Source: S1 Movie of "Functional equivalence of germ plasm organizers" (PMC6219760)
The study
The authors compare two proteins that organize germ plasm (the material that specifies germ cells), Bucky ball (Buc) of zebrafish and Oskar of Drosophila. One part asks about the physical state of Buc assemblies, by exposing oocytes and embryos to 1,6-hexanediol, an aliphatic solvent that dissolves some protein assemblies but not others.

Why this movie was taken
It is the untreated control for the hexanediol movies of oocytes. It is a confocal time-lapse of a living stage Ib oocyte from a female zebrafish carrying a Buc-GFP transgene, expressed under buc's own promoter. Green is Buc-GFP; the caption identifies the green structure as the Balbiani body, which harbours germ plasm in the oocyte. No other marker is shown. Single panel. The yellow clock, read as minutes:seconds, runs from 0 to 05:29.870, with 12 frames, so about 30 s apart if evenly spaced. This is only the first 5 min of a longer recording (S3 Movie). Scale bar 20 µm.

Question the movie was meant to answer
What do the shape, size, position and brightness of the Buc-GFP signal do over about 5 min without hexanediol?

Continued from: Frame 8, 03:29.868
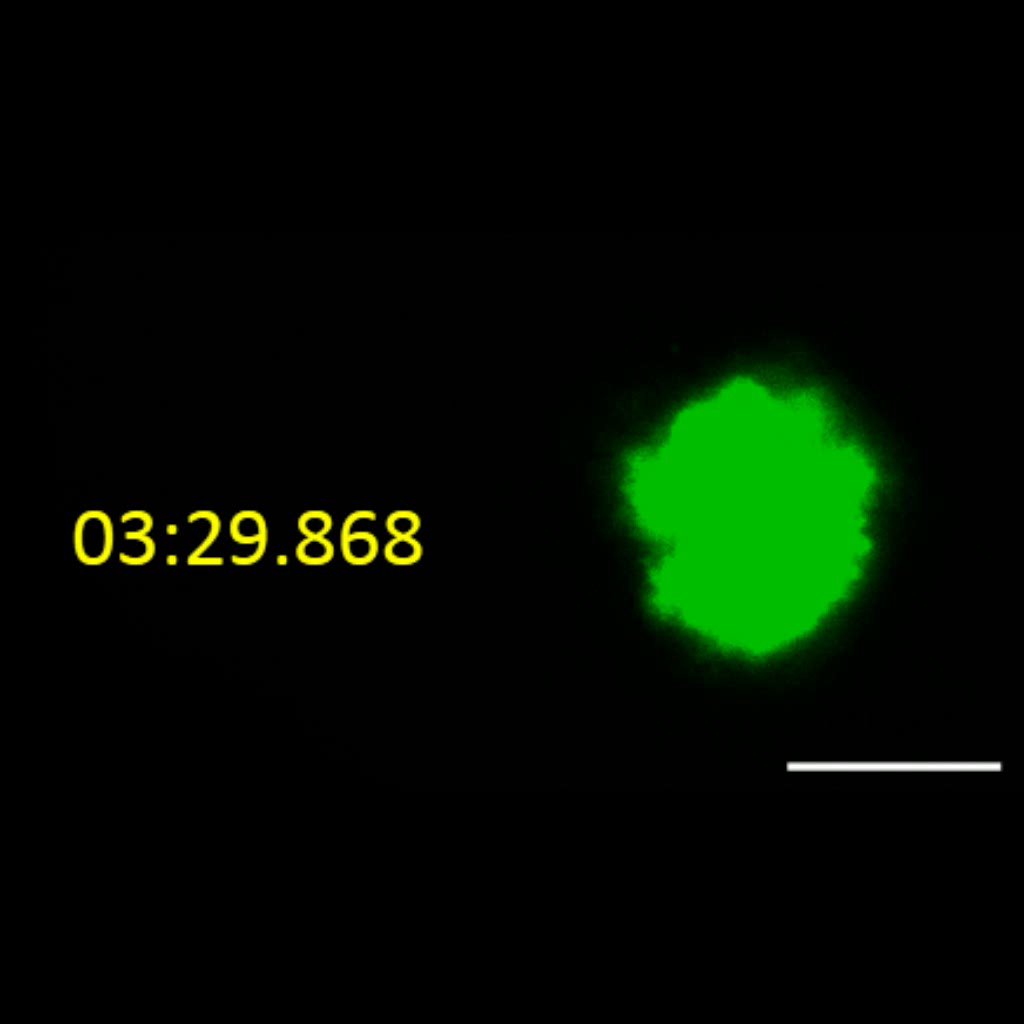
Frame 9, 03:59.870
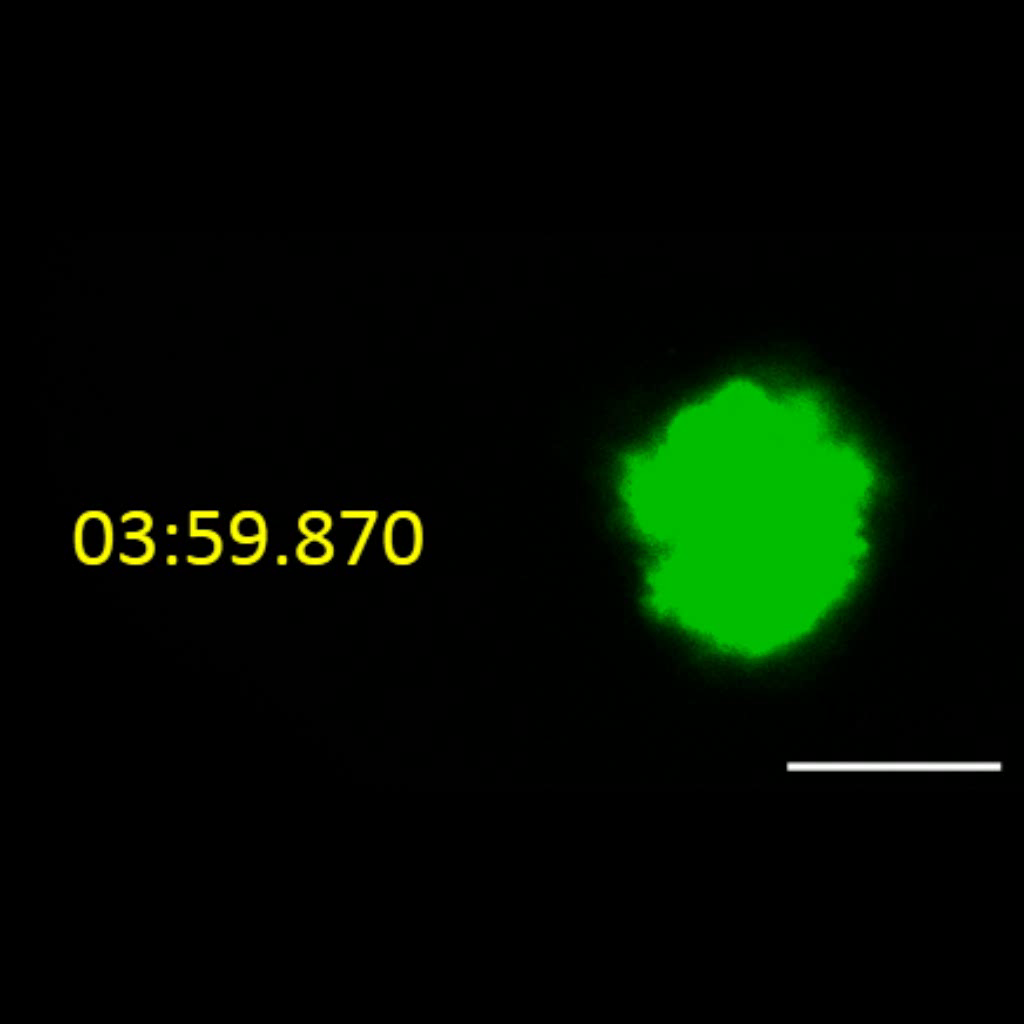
The Balbiani body remains a single, stable assembly at four minutes, and its Buc network again moves without visibly flowing. Both flanks have shifted about 0.3–0.4 µm toward the notched side, so width is conserved, while the two ends have stayed within about 0.2 µm of their previous level. The pause in movement toward the scale-bar end therefore continues, leaving only slow sideways drift, most simply explained by movement of the whole oocyte.

The side notch, the lower lobe and the small bump on the far flank can all still be matched. The slight narrowing of the notch seen at 03:30 has not progressed, so it is better read as a change of slice than as the start of active remodelling. Four minutes without visible rounding further disfavours a runny drop but still allows a slowly relaxing gel. The surrounding cytoplasm shows no build-up of Buc-GFP, so the untreated oocyte shows no detectable net release.

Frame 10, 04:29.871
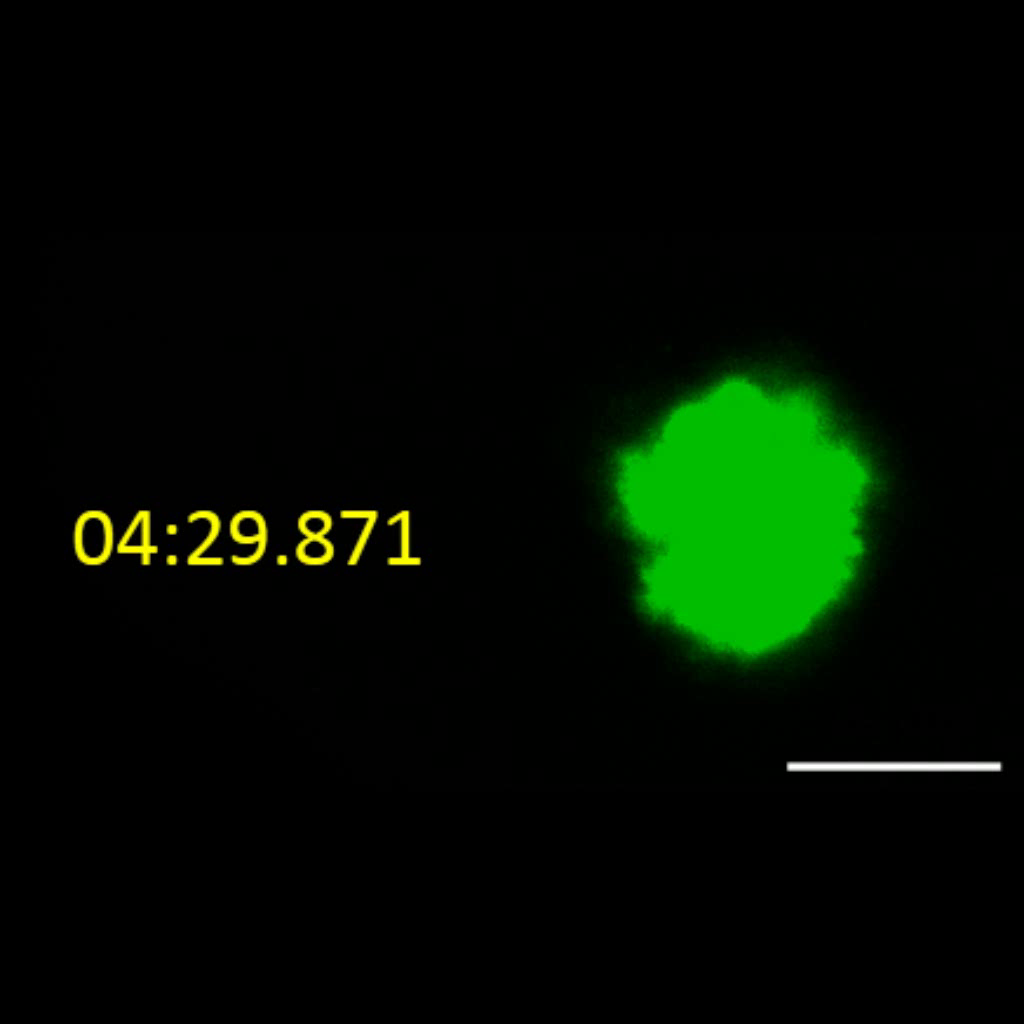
The Balbiani body stays a single compact assembly at four and a half minutes, with its Buc network still moving as one piece. Both flanks have shifted about 0.4 µm toward the notched side and the lower tip about 0.5 µm, while neither end has moved appreciably along the other axis. This continues the slow sideways drift, most simply that of the whole oocyte. Because the two flanks move equally, width is conserved to within a tenth of a micrometre, and the body neither contracts nor loses area.

The side notch, the lower lobe and the small bumps on the far flank all persist, so surface tension still has not visibly smoothed the body. The surrounding cytoplasm gains no detectable Buc-GFP. The untreated baseline therefore remains one of stable shape and no visible net release, although saturation still hides modest interior changes and molecular exchange remains untested.

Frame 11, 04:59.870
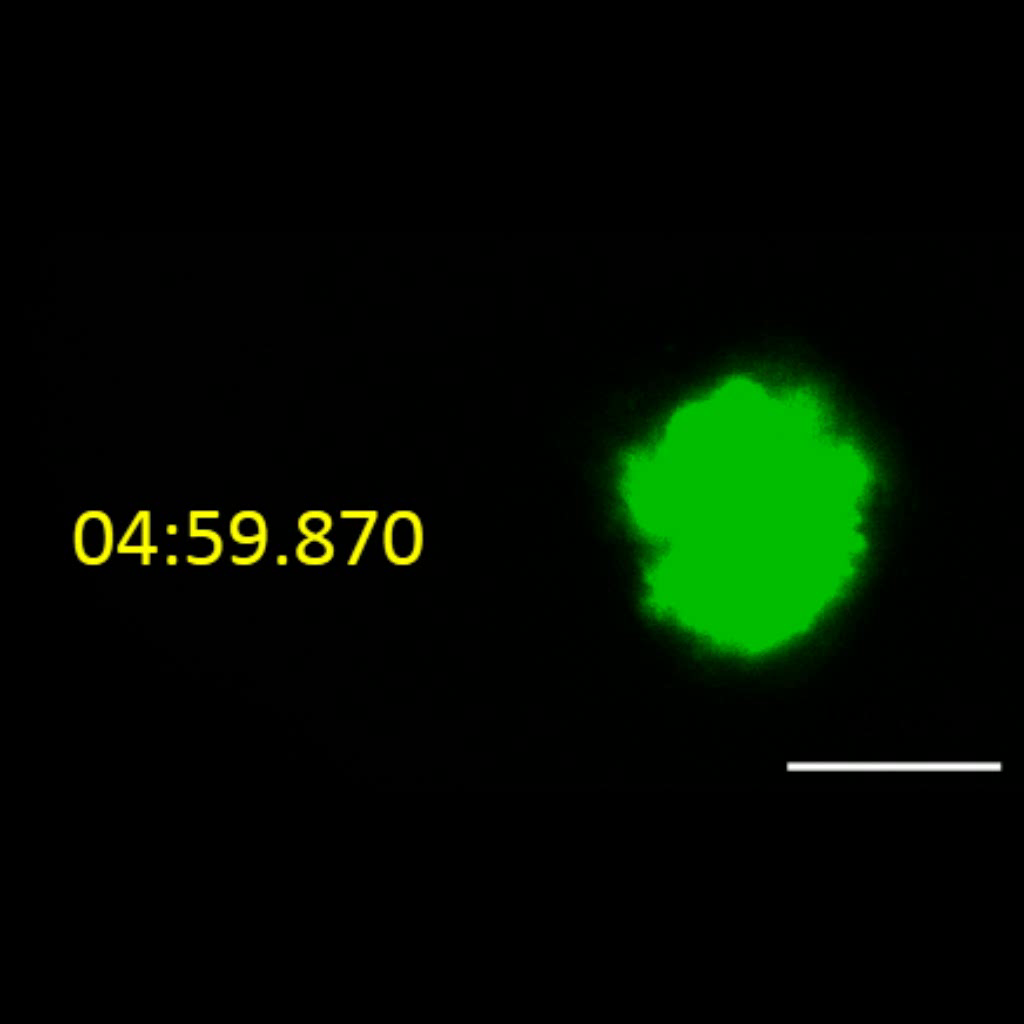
The Balbiani body is still one intact assembly at five minutes, but its sideways drift has reversed. Both flanks and both ends have moved about 0.2–0.4 µm away from the notched side, with perhaps 0.15 µm of movement away from the scale-bar end, so width and length are conserved within error. A back-and-forth shift of the whole mass fits small movements of the oocyte or stage better than steady transport within the cell.

The Buc network keeps its side notch, lower lobe and far-flank bumps, with no sign of rounding. The clearest change is at the margin: the dim shoulder and the edge below the lower lobe, on opposite sides of the body, both gain Buc-GFP signal, by roughly 5–10%. These are the regions that dimmed together in the first 30 s. Such a coordinated step, arriving with a reversal of motion, most likely means that the optical slice has tilted or shifted back, rather than that Buc has been recruited at both places. The surrounding cytoplasm shows no build-up of Buc-GFP. Five minutes without solvent thus brings no visible dissolution or fusion of lobes, giving a stable reference for hexanediol treatment over the same period, within the limits of saturation.

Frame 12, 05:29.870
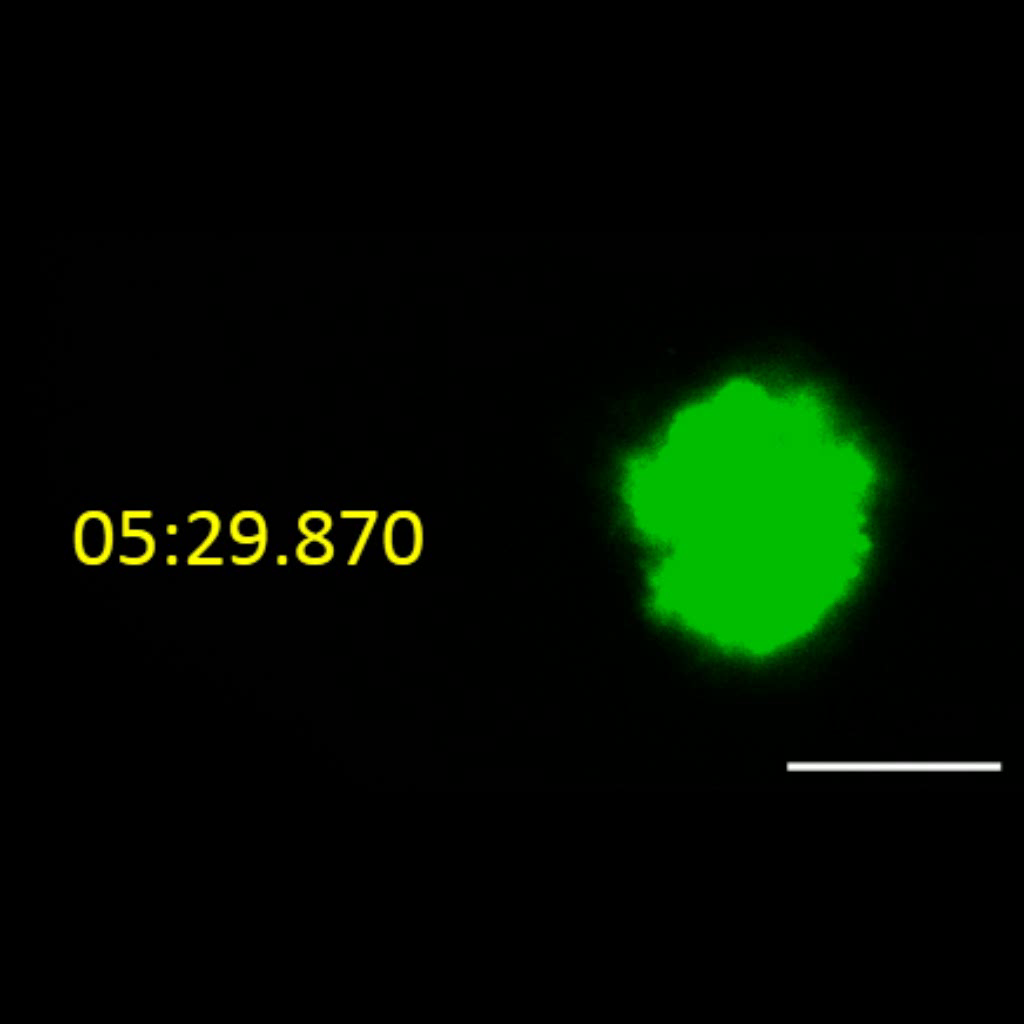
The Balbiani body ends this recording as it began, a single compact Buc assembly. Over the last 30 s its flanks have moved about 0.3 µm further away from the notched side and its lower tip about 0.5 µm, while the top has barely moved sideways. This continues the reversal seen at 05:00, with a turn of about 1°, and again fits small movements of the oocyte or stage better than directed transport.

The side notch, lower lobe and jagged far flank persist. The dim shoulder and the edge below the lower lobe keep the brighter signal they gained at 05:00, close to their level at the start, so the earlier dimming there was not a lasting loss of Buc. No Buc-GFP haze builds up in the surrounding cytoplasm.

Across five and a half minutes, the untreated oocyte shows no visible rounding, dispersal or clear size change. That disfavours a runny drop but allows a slowly relaxing gel. Saturation hides modest interior loss, molecular exchange is untested, and resistance to hexanediol must come from the treated oocytes.

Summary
In the early zebrafish oocyte, Buc organizes the Balbiani body, a membrane-less store that, from other work, holds mitochondria, ER and germ-plasm RNAs and marks the future vegetal pole. Buc probably builds it by self-association into an amyloid-like network, as Xvelo does in the frog (PMC5605089). In this untreated oocyte, Buc-GFP stayed in one compact mass about 23 by 26 µm from 0 to 05:30. The side notch and main lobes persisted and no Buc-GFP haze built up in the cytoplasm.

The body moved almost as a unit, back and forth: about 1 µm toward its notched side by 00:30, back by about 1.4 µm by 01:30, then mainly along its length to 03:00. It drifted toward the notched side until 04:30 and then partly reversed, ending about 1 µm from its start. It also rocked by 1–2° in both senses. The whole oocyte or the stage probably moved, but without a visible nucleus or cortex, motion inside the cell remains possible. The dim shoulder and the edge below the lower lobe dimmed together by 00:30 and recovered together by 05:00, probably because the optical slice tilted and returned.

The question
Without hexanediol, the Balbiani body keeps its size (area within about 1.5%) and shape for 5.5 min and wanders by only 1 µm or so, with slight rocking. The movie answers this clearly for shape, size and position in the image: frames 00:00, 01:30, 03:00, 04:00 and 05:30 show the same notch and lobes, with no rounding or dispersal. It answers only partly for brightness. The unsaturated margin shows no net dimming and the cytoplasm no gain, but saturation hides interior changes, and position within the cell is unknown. In the companion treated movie, by contrast, the recorded signal falls by about three quarters and the outlined area by about half over the same time. That marked fade has no counterpart here, though one oocyte of each kind, with different display saturation, is a limited comparison. The persistent notch disfavours a runny drop, but does not by itself show a solid.

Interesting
1. The notch, about 3 µm deep, did not relax in 330 s. If Buc behaved as a simple liquid, its viscosity-to-tension ratio would have to exceed roughly 100 s/µm; a gel needs no such figure. Persistence is near certain, the mechanical reading moderate. FRAP, micropipette aspiration or longer imaging would test it.

2. Much of the margin is lobed and jagged at about 1 µm, whereas the lower margin on the far side is smoother. Packed mitochondria or incompletely merged Buc aggregates could roughen it, and contact with nucleus or cortex could flatten one side. The asymmetry is clear, the causes are guesses. Three-dimensional imaging with mitochondrial, nuclear and membrane dyes would test them.

3. A dim fringe persists, broadest at one shoulder and beside the notched flank. It may be a looser Buc layer exchanging with cytoplasm, or simply out-of-focus signal; its step changes at 00:30 and 05:00 favour a focus contribution. Confidence in a real layer is low. Unsaturated z-stacks, with FRAP of fringe against core, would distinguish these.

4. One very faint granule, about 1 µm across, lies some 5 µm outside the bright margin on the notched side's shoulder. It keeps that distance in every frame and travels with the body. It may be a small outlying Buc granule. Its shared motion suggests that the nearby cytoplasm moves too, supporting movement of the sample. The shared motion is fairly certain, the identity a guess; a second germ-plasm marker would test it.

